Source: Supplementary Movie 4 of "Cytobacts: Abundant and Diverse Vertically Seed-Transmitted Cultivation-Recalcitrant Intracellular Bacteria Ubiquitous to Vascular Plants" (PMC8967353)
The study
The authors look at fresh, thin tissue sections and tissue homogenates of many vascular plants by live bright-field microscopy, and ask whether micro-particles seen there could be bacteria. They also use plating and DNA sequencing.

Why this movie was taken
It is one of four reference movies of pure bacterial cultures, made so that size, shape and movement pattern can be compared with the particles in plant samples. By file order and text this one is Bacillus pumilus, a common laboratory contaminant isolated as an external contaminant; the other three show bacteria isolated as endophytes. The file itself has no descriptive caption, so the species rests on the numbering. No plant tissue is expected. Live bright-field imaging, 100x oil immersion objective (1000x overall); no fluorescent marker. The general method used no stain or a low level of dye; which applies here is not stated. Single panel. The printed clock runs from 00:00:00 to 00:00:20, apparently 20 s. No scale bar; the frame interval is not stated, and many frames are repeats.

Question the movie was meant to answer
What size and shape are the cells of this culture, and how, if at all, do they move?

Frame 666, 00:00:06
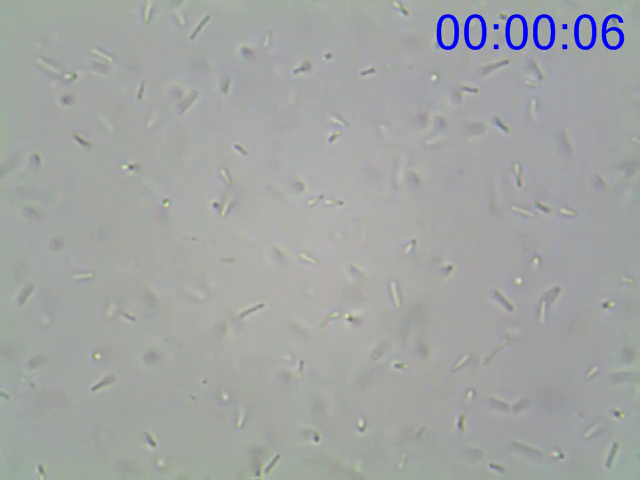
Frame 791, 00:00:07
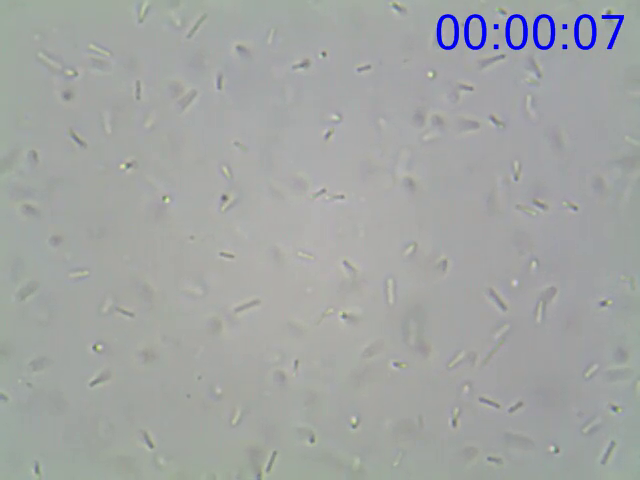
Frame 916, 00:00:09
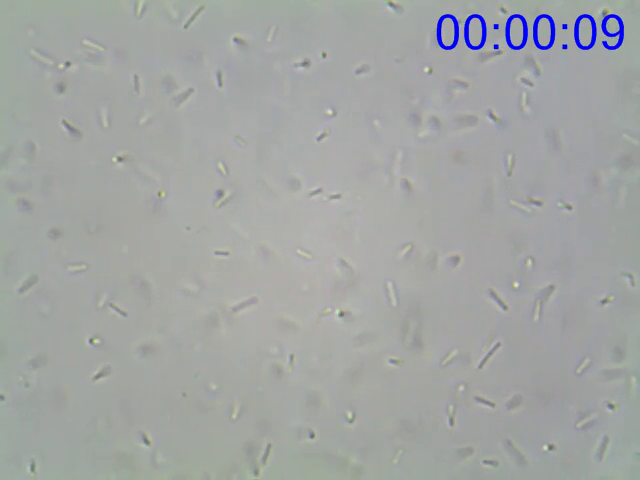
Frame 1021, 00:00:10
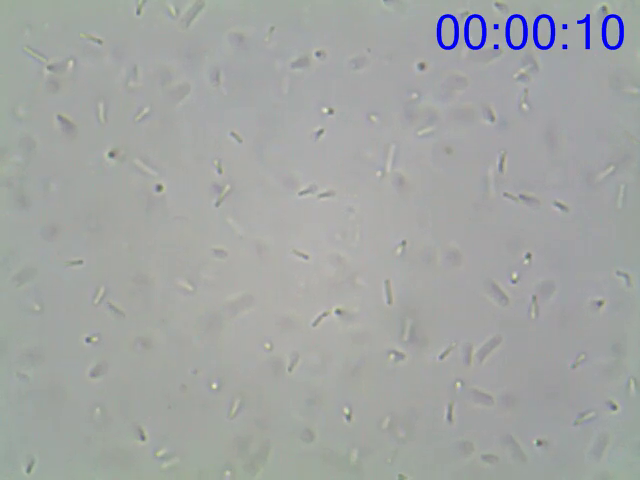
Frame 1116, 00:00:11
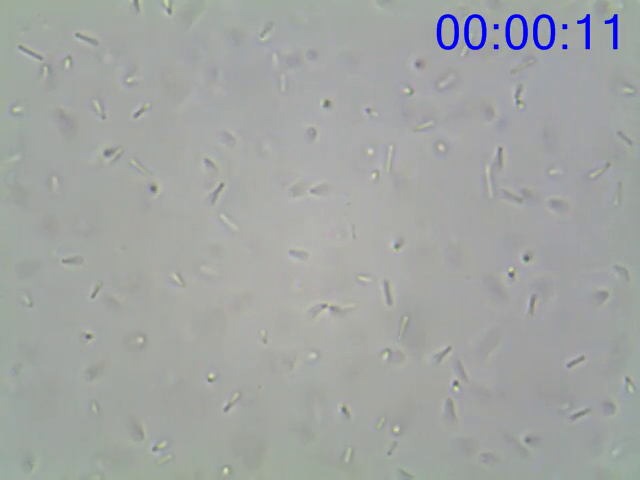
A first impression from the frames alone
One rod in a passive population becomes active: fast large turns, then directed travel and a reversal. Seen: this cell swings through tens of degrees to over 100 degrees within tenths of a second, slides along its neighbour, travels roughly one cell length per second in a consistent direction, then turns and backs off near 12 s, while neighbours only drift and turn slowly. Established: Bacillus populations can mix motile and non-motile cells, and loosely held flagellated cells can wriggle before swimming away. Inference: a rare motile cell, or one newly freed from a neighbour, perhaps a sister. The travel is slow for Bacillus swimming, so wall drag, few flagella, a poor energy state or partial tethering could all be involved. This matters because the movie serves as a reference for how this culture moves.

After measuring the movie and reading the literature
One weakly swimming cell among drifting, jiggling bacteria
In a reference film of a Bacillus culture with about 125 objects detected per frame, nearly all of which only jiggle and drift, one rod stays beside a neighbour for about eight seconds, then travels in a directed way for two seconds at about one cell length per second before turning back.

What could not be tested comes first: no flagella label, no de-energised control and no depth measurement exist for this movie, so the cause of the motion is inferred.

The film shows rods of a presumed Bacillus pumilus culture in liquid, about 125 detected objects per frame. They jiggle, turn and share a drift of about 2.4 px/s on each axis. One rod in the lower right behaves differently. For about eight seconds it stays near one pole of a long rod. It then moves past that rod's flank and about a cell length beyond: 49 px in 2.0 s at straightness 0.91 after drift removal, hand-read. It then turns and goes back about 22 px. An automatic track from a single seed at frame 953 agrees with the hand positions to a median 1.6 px and gives a largest one-second move of 28.8 px; 0 of 210 neighbour tracks reach 25 px, the maximum being 17.4. Diffusion at five times the neighbours' rate would give 44 px in two seconds about once in a million. A neighbouring long rod does not follow, so local flow is unlikely, though not excluded.

Two parts of the claim weaken. First, the cell does not become active at frame 666: it is near that pole from the start, out of focus, and turning by 361-617. Second, fast turning is weak evidence. Its early rms of 48 degrees per 0.2 s is above all 138 comparable neighbours (maximum 35), but single steps of 73 degrees or more occur in 39 of those 138, and its later turning is close to their 90th percentile. Two other real cells moved about 26 px in 2.6 s, so the neighbours' tail is broad.

The best reading is one hindered, weakly swimming cell. If the cell is 2.5 um long its speed is about 3 um/s, the lower edge of the 3-32 um/s reported for B. subtilis, of which 20% were motile (PMC9069135). In B. pumilus BA06, 69.8% of cells carried flagella (PMC6492404). A mixed population is therefore ordinary.

Run-like tracks occur in Video_1 and Video_2 (4 of 424, 4 of 279) and not Video_3 (0 of 163), none confirmed by eye.

The source paper calls these 'longer motile rods' and reports no tracking in the passages read. The modest value is a caution for this one reference movie: most visible movement fits Brownian motion plus drift, and one cell was found with a clear directed run. That count is a minimum, because the tracker loses faint and fast cells.

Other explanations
1. Brownian motion of a less hindered cell. For: broad neighbour tail; rapid turning is partly expected of tilted rods. Against: 0 of 210 at 25 px in 1 s. Likelihood 0.07.
2. Local flow or shear at its depth. For: field drifts and depth is unmeasured, so not fully excluded. Against: adjacent in-focus rod does not follow; reversal. Likelihood 0.08.
3. Two cells linked as one. For: contrast inverts and a smear lies in the path. Against: continuous fine steps; automatic track through 953-1241. Likelihood 0.03.
4. Passive tether or recoil. For: about 8 s near one pole. Against: travel continues past the rod. Likelihood 0.02.
5. Onset of motility at 666: rejected.

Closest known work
Nearest: PMC9069135 (opened by keyword), B. subtilis at 28 C, about 20% of cells motile, speeds 3-32 um/s, others Brownian. Same: swimmers among passive cells with a slow tail. Differs: species, volume imaging, many cells.
PMC6492404 (opened by keyword): wild-type B. pumilus BA06, 69.8% of cells flagellated, 23.7% in a scoC mutant; plate motility. Same: species, mixed flagellation. Differs: no live single-cell tracks.
PMC7912260 (opened by keyword): same group, moving Staphylococcus culture; no pumilus match.
PMC6282208 and PMC6855561: abstract openings only.
Left as new: one tracked example in a presumed B. pumilus film, with no new principle.

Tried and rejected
Second swimmer: nine automatic candidates viewed, not the full ranked list. None shows a comparable run: several are linker jumps between neighbouring objects (for example frames 29, 609 and 905), one is a smudge resolving into a rod, one drifts slowly, and two are real cells moving about 26 px in 2.6 s (frames 457 and 601), the second partly by tilting. My earlier statement that the three strongest were viewed was wrong, and my earlier turn comparison (48 against 18 deg) left out less elongated rods; the fair maximum is 35. Onset at 666, identity swap and camera drift: rejected or subtracted. A Video_1 hit could not be confirmed by eye. The linker loses fast or faint cells, so one is a minimum.

